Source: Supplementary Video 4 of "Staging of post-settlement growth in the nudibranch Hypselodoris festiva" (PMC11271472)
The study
The authors rear the sea slug Hypselodoris festiva from eggs to adults in the laboratory at 22 °C and divide its growth after settlement into stages, using features visible from outside such as organs and body colour.

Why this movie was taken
It is part of the description of the early juvenile phase, when animals feed on pieces of the sponge Dysidea sp. It shows one live, untreated stage J2 juvenile (a stage starting about 30 days after hatching). There is no fluorescent marker; colours are those of the animal and its contents. The mantle is see-through at this age and contains spicules; the digestive gland takes up most of the body cavity and is often filled with food. Single panel. An on-screen label marks the mouth, at the upper left in the first frame, so the posterior end is toward the lower right. Juveniles of this size were filmed through a stereomicroscope. Frame interval, playback speed and scale are not given.

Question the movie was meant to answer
What do the body, the mantle edge and the gut contents do during the clip, and does any material leave the body, and if so where?

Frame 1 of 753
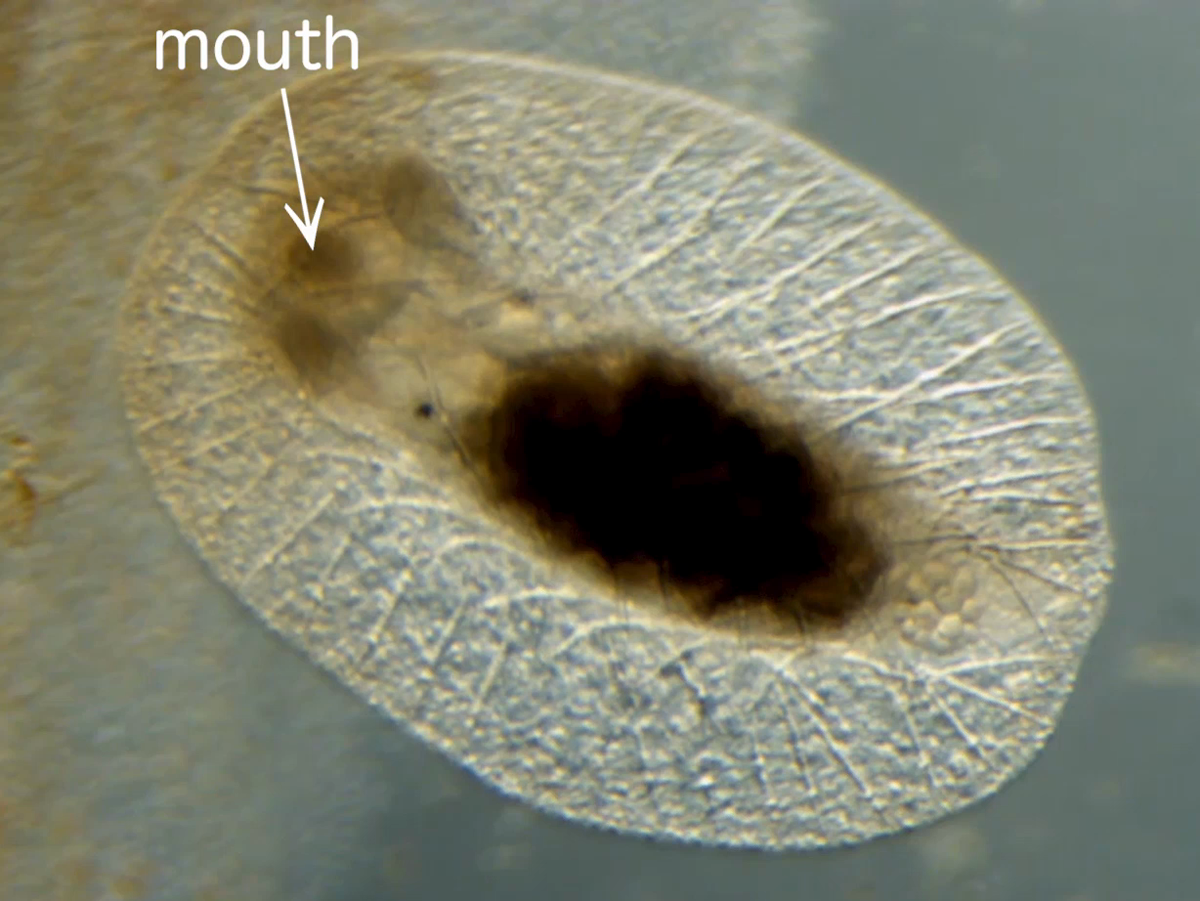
This juvenile is a small dorid sea slug whose see-through mantle spreads as a broad skirt beyond the narrower body, stiffened by mineral spicules that radiate toward the margin. In related dorids, a muscular buccal mass with a radula takes in sponge tissue. The food passes to the stomach and into the digestive gland, whose cells absorb and break it down, while the intestine carries residue to an anus near the rear midline. The movie asks whether the gut contents shift, how the body and mantle edge move, and whether material leaves, and where.

The gland is now heavily loaded: it fills most of the central body and blocks the transmitted light, except at its thinner, lobed rim. This fits recent feeding on Dysidea, and the head rests over granular material that is probably sponge. Two darker lobes flank the mouth. They are probably the paired retractable rhinophores, which this species already carries at the earlier stage J1, seen nearly end-on; oral tentacles are also possible. Two small pigment spots just ahead of the gland are probably the eyes. Behind the gland sits a cluster of pale, rounded bodies; they could be mantle glands, tissue vesicles or gut contents, and one frame cannot decide. The mantle is spread flat with a smooth, nearly continuous margin, and no material is visibly leaving the body.

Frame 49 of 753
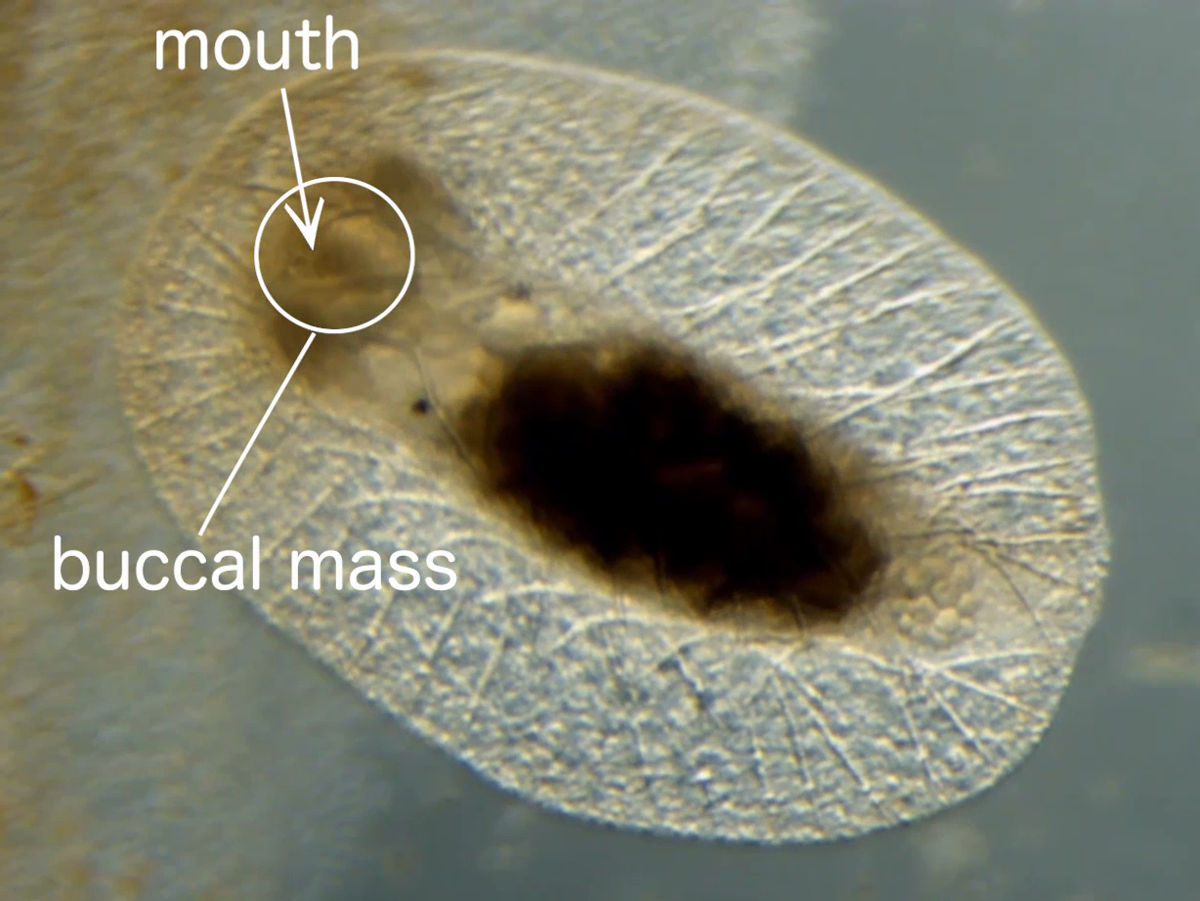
The juvenile is working its head and buccal mass against the granular material beneath it while the mantle stays spread. The buccal mass, now labelled, is the rounded muscular body at and just behind the mouth. Over this interval the compact dark patch at the mouth becomes broader and more diffuse, and a paler, rounded outline with curved bands emerges around it. The lobes flanking the mouth also change position and outline, so the soft head is moving as a unit.

The body makes one small pulse as this happens. The eyespots slide toward the head by about one per cent of the body length until near frame 41 while the rear mantle margin draws in, and both then largely go back. Body-wall muscle probably pushes the head onto the sponge and lets it return. Muscles probably also reshape the buccal mass to press or retract the radula, as in feeding dorids, though head tilt or a small focus change could produce part of this. No fragment can be followed into the gut, so swallowing is not shown.

The digestive gland stays packed, but a dim reddish streak appears in its opaque core by about frame 41, where a little more light passes. The posterior cluster of pale bodies keeps its arrangement, and nothing leaves the body.

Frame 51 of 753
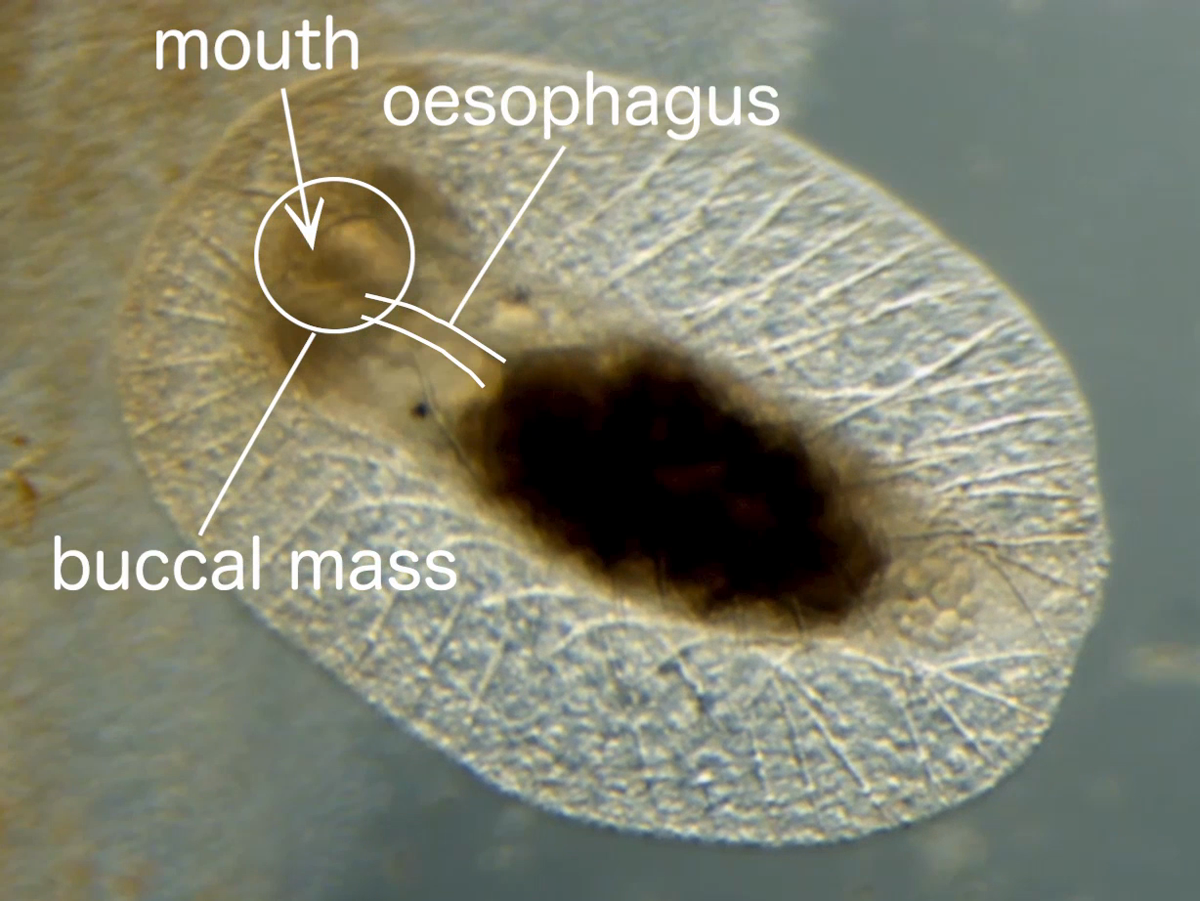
The juvenile moves only slightly across these two frames: the front of the mantle and the outline of the buccal mass shift a little, while the eyespots, gland outline and rear margin stay essentially in place. This is the tail of the return from the small forward pulse. Nothing leaves the body, and the interval is too short to test feeding or gut transport.

The authors now mark the oesophagus, which runs from the rear of the buccal mass, between the two eyespots, to the front of the loaded digestive gland. In other nudibranchs, the oesophagus passes through a ring of ganglia at this level, with the eyes close to the brain, so the pale, rounded tissue near the eyespots is probably partly ganglia.

The marked path is pale and translucent, so no dense bolus is evident in it at this moment. Food is known to move down this tube by muscular contraction and ciliary beating, probably in small intermittent portions. A later dark plug moving along this path would show swallowing, or regurgitation if it moved toward the mouth.

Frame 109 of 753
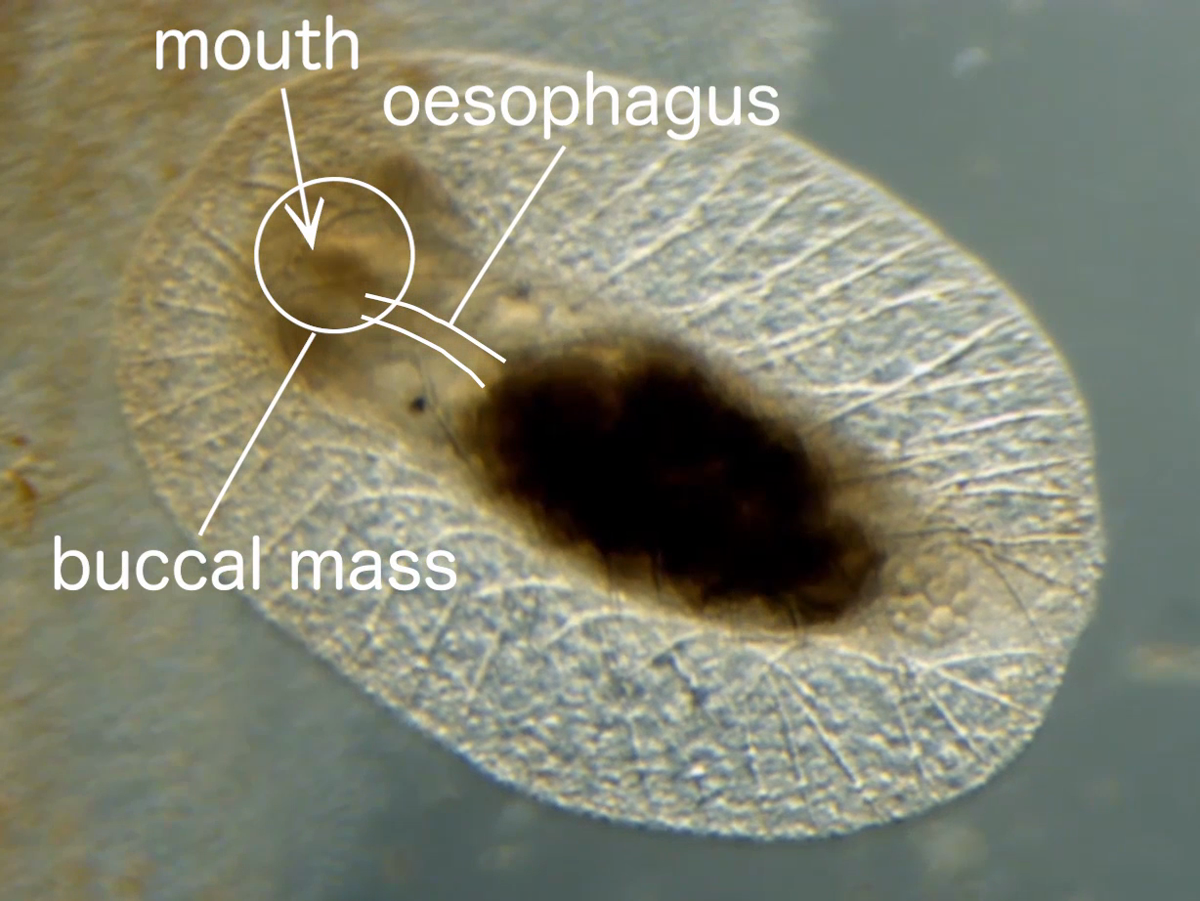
The digestive gland is slowly reshaping while the buccal mass keeps working. Beside the end of the marked oesophagus, the gland's outer rim bulges slightly and becomes paler and more translucent, mostly in the later part of the interval. Over the same later part, the reddish streak in the core, which had strengthened until about frame 91, fades again. Front rim and core therefore change in opposite directions. Muscle in the gland wall probably squeezes or relaxes the lobes, which would mix food and bring it against the absorptive cells. A pull from the head or a slight tilt of the body could also expose a thinner rim, and the change is too small to show net transport.

Within the buccal mass, the pale curved bands give way to a darker patch near the mouth, consistent with continued muscular movement. The oesophagus stays pale with no bolus, so this activity is not yet tied to swallowing. The eyespots and the mantle margin shift only slightly, the mantle stays spread, and nothing leaves the body.

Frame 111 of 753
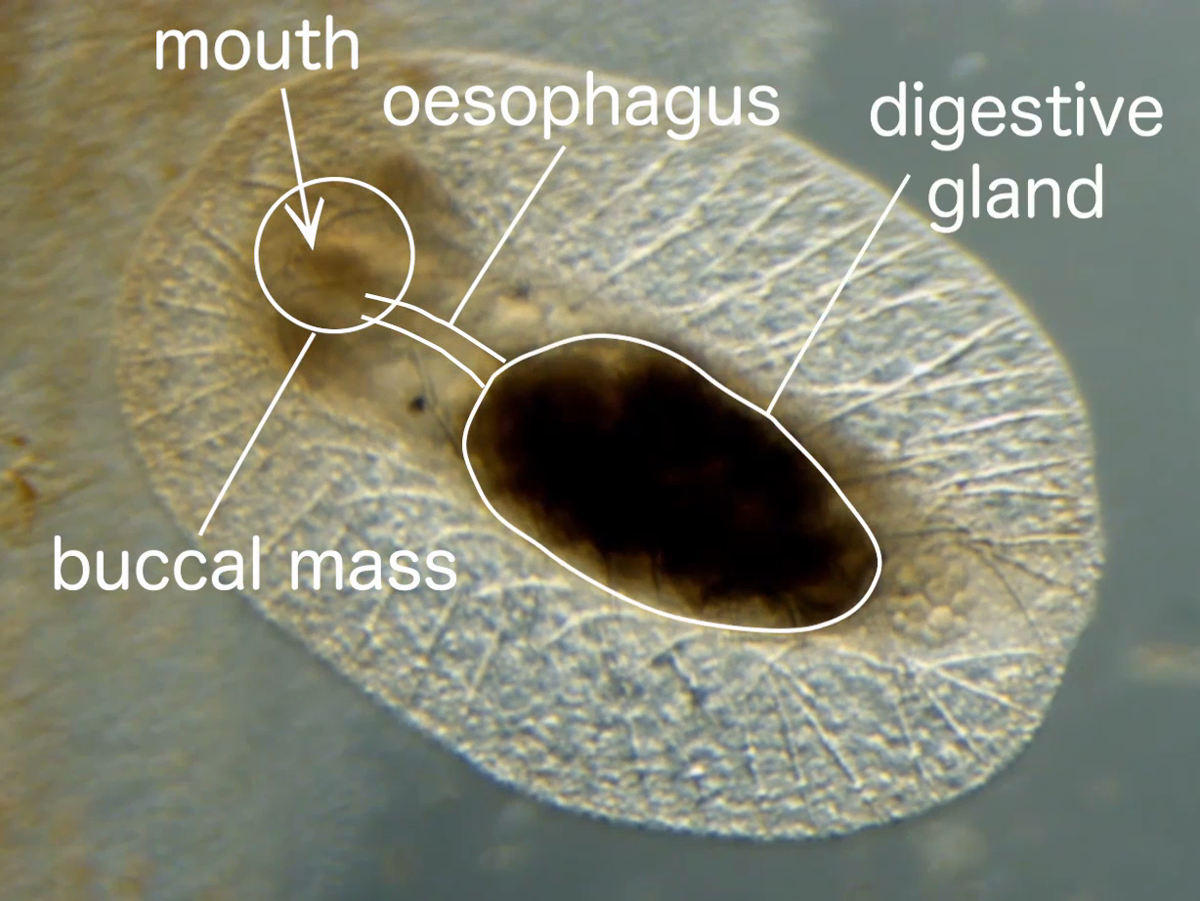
The juvenile makes no clear new movement across these two frames: the gland's rim and dark core, the spicule rays and the mantle edge all hold their positions, and nothing leaves the body. So brief a gap cannot test slow gut contractions.

The authors now outline the digestive gland, confirming that the dark central mass is the loaded gland and that the oesophagus leads to its front end. The paler front rim falls inside the outline, which supports reading the earlier change there as a change in the gland itself, although its cause remains open. The posterior cluster of pale bodies lies outside it, so these are less likely to be food held in the gland; mantle glands or other tissue remain possible. A brownish, translucent fringe also extends beyond the gland's rear flank. It is probably body wall, or perhaps part of the intestine, whose course is not visible here.

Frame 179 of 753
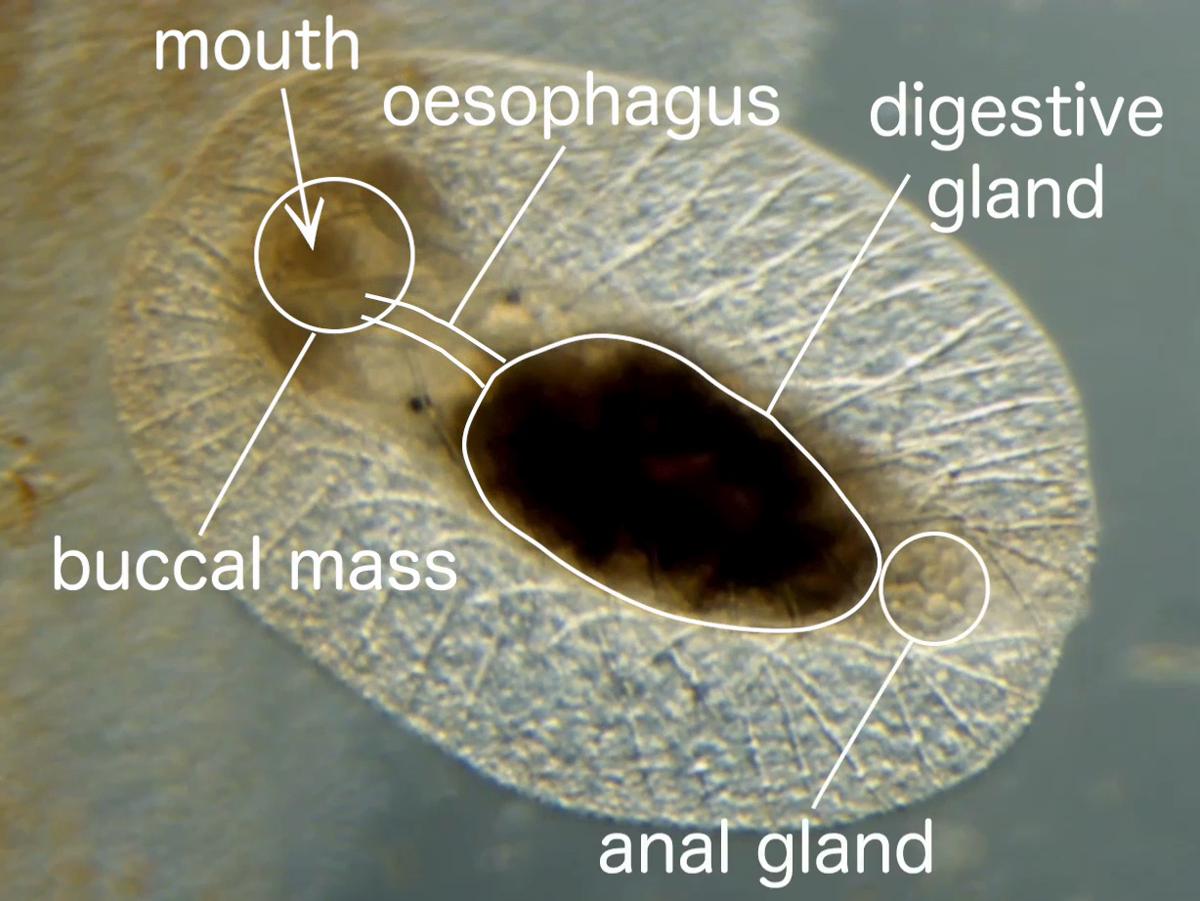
The digestive gland is redistributing its contents. The dim reddish streak in its opaque core, almost gone by about frame 131, comes back mostly late in the interval, while the front rim beside the oesophagus darkens. The gland wall probably squeezes the lobes, thinning the load centrally and letting some light through, which would mix the food. A slight flattening or tilt could do the same, and no net movement toward the rear is shown.

The buccal mass gathers its diffuse dark material into a compact, rounded patch near the mouth by about frame 125 and holds it, softening only slightly by the end. This is probably the radular apparatus or food held against the mouth. No bolus appears in the oesophagus. The mantle margin advances very slightly at the head and draws in by about two per cent of the body length at the rear while the eyespots move less, so this is a small body adjustment, not crawling.

The authors identify the posterior cluster as the anal gland, which replaces my suggestions of mantle glands or gut contents. In other gastropods, organs with this name lie beside the anus, so the outlet is probably nearby. The cluster keeps its arrangement, and nothing leaves there.

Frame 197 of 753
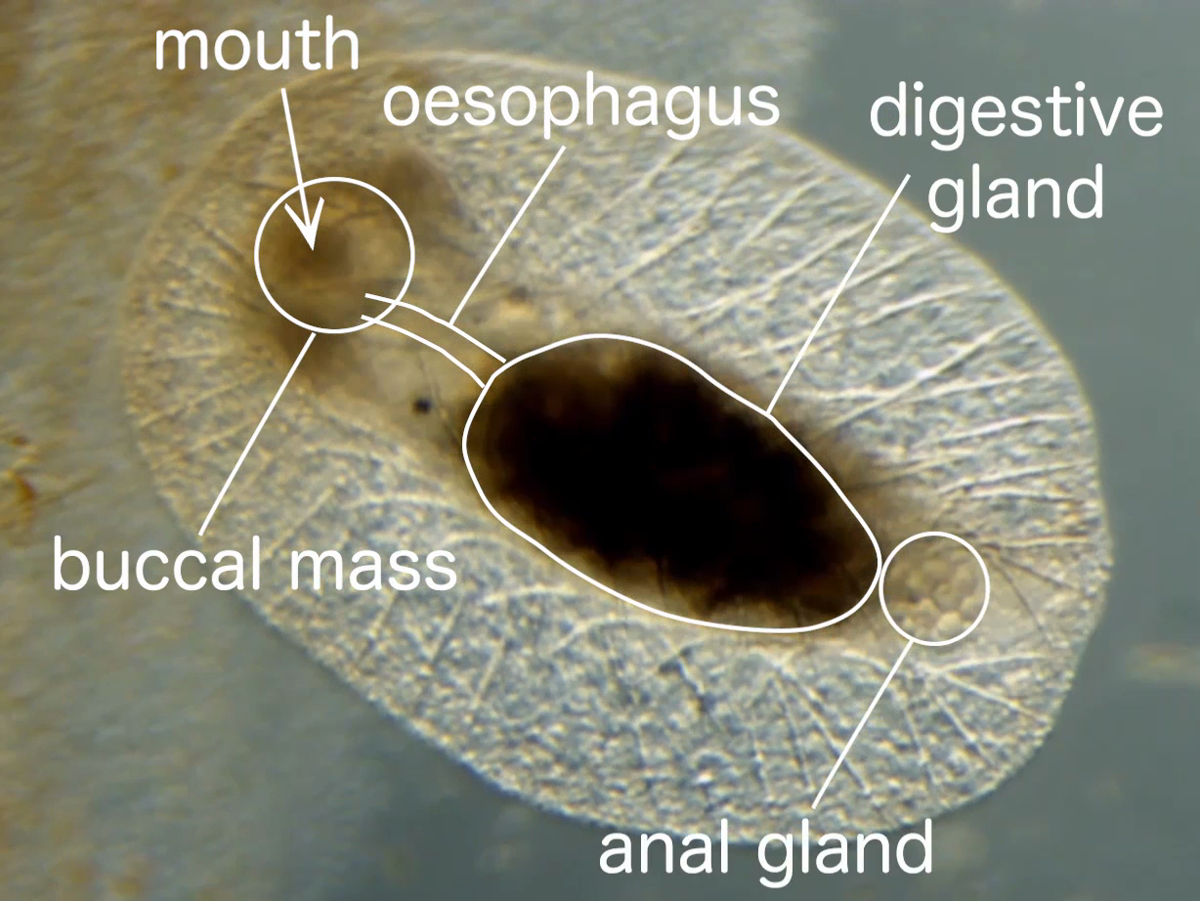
The juvenile does nothing new here. It is held still for labelling through frame 195, and the clip then cuts back to the footage first seen at frame 33. The apparent jump of the mantle toward the rear, and the dimming of the reddish streak in the digestive gland, come from that cut and are not a muscle contraction or a passing squeeze.

The two states placed side by side do show how far the slow adjustments between them had added up. By the held moment, the rear mantle margin lay about two per cent of the body length further in than at frame 33, while the eyespots had moved by less than one per cent. The flexible skirt can therefore change its spread partly independently of the head, probably through muscle in the mantle and body wall. The reddish streak was also stronger by then, and the front rim of the gland darker. The oesophagus shows no bolus in either state, and nothing leaves the body.

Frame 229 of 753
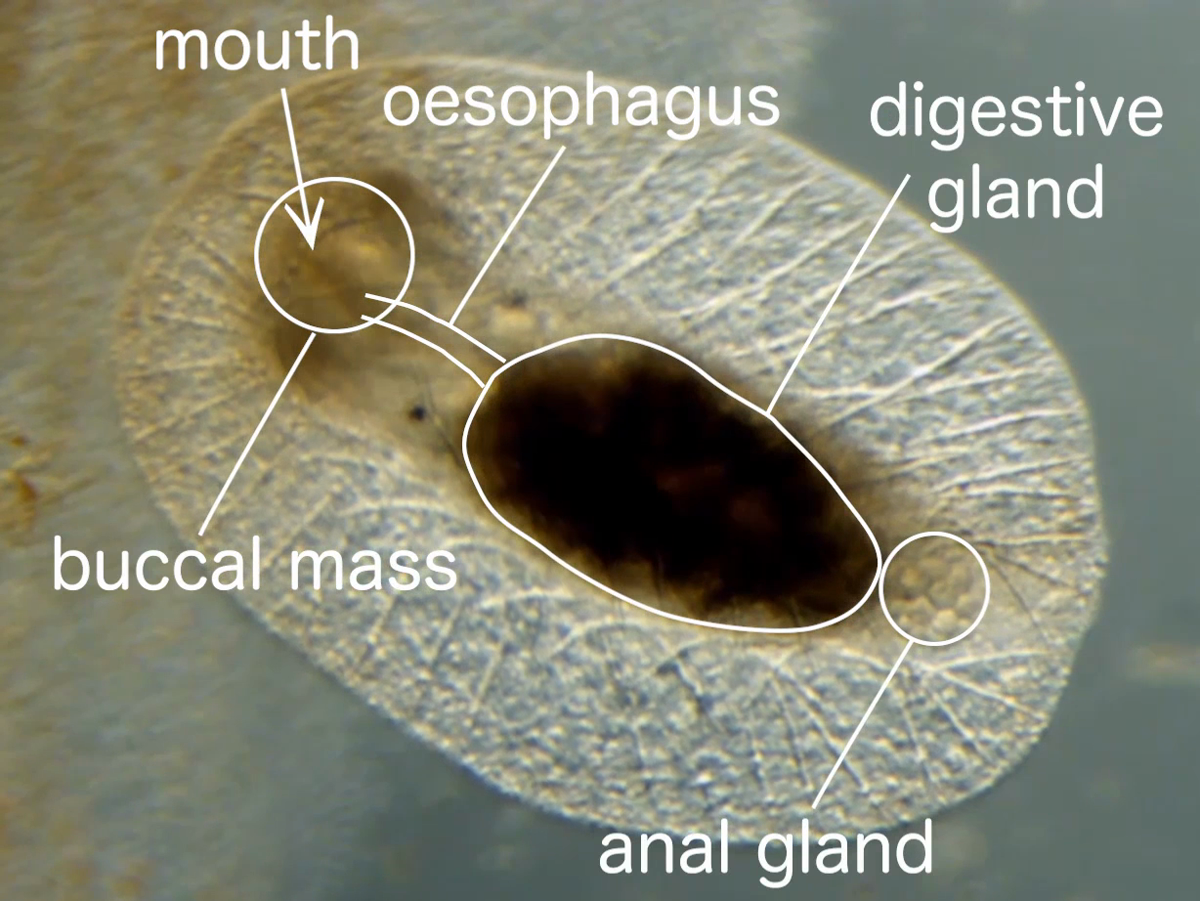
The juvenile repeats no behaviour here: the clip is replaying frames 33 to about 83 without the labelling pause, so this is a second look at the same events, not a second cycle. The small pulse is seen again. The eyespots ease toward the head and the rear mantle margin draws in until about frame 205; the margin then spreads partly back by about 215 and the skirt settles. This fits brief contraction and relaxation of body-wall muscle, probably while the head is engaged with the sponge, rather than crawling.

The buccal mass keeps changing shape. The dark patch at the mouth gradually breaks up, paler rounded tissue emerges beside it, and a faint darker band extends toward the start of the oesophagus. Muscles are probably repositioning the radula and its support, though head tilt could contribute. The band does not continue down the oesophagus, so it is not evidence of swallowing.

The reddish streak in the digestive gland strengthens through the pulse and keeps strengthening after the margin has settled, so body position alone does not explain it well. The anal gland bodies shift slightly with surrounding tissue, and nothing leaves the body.

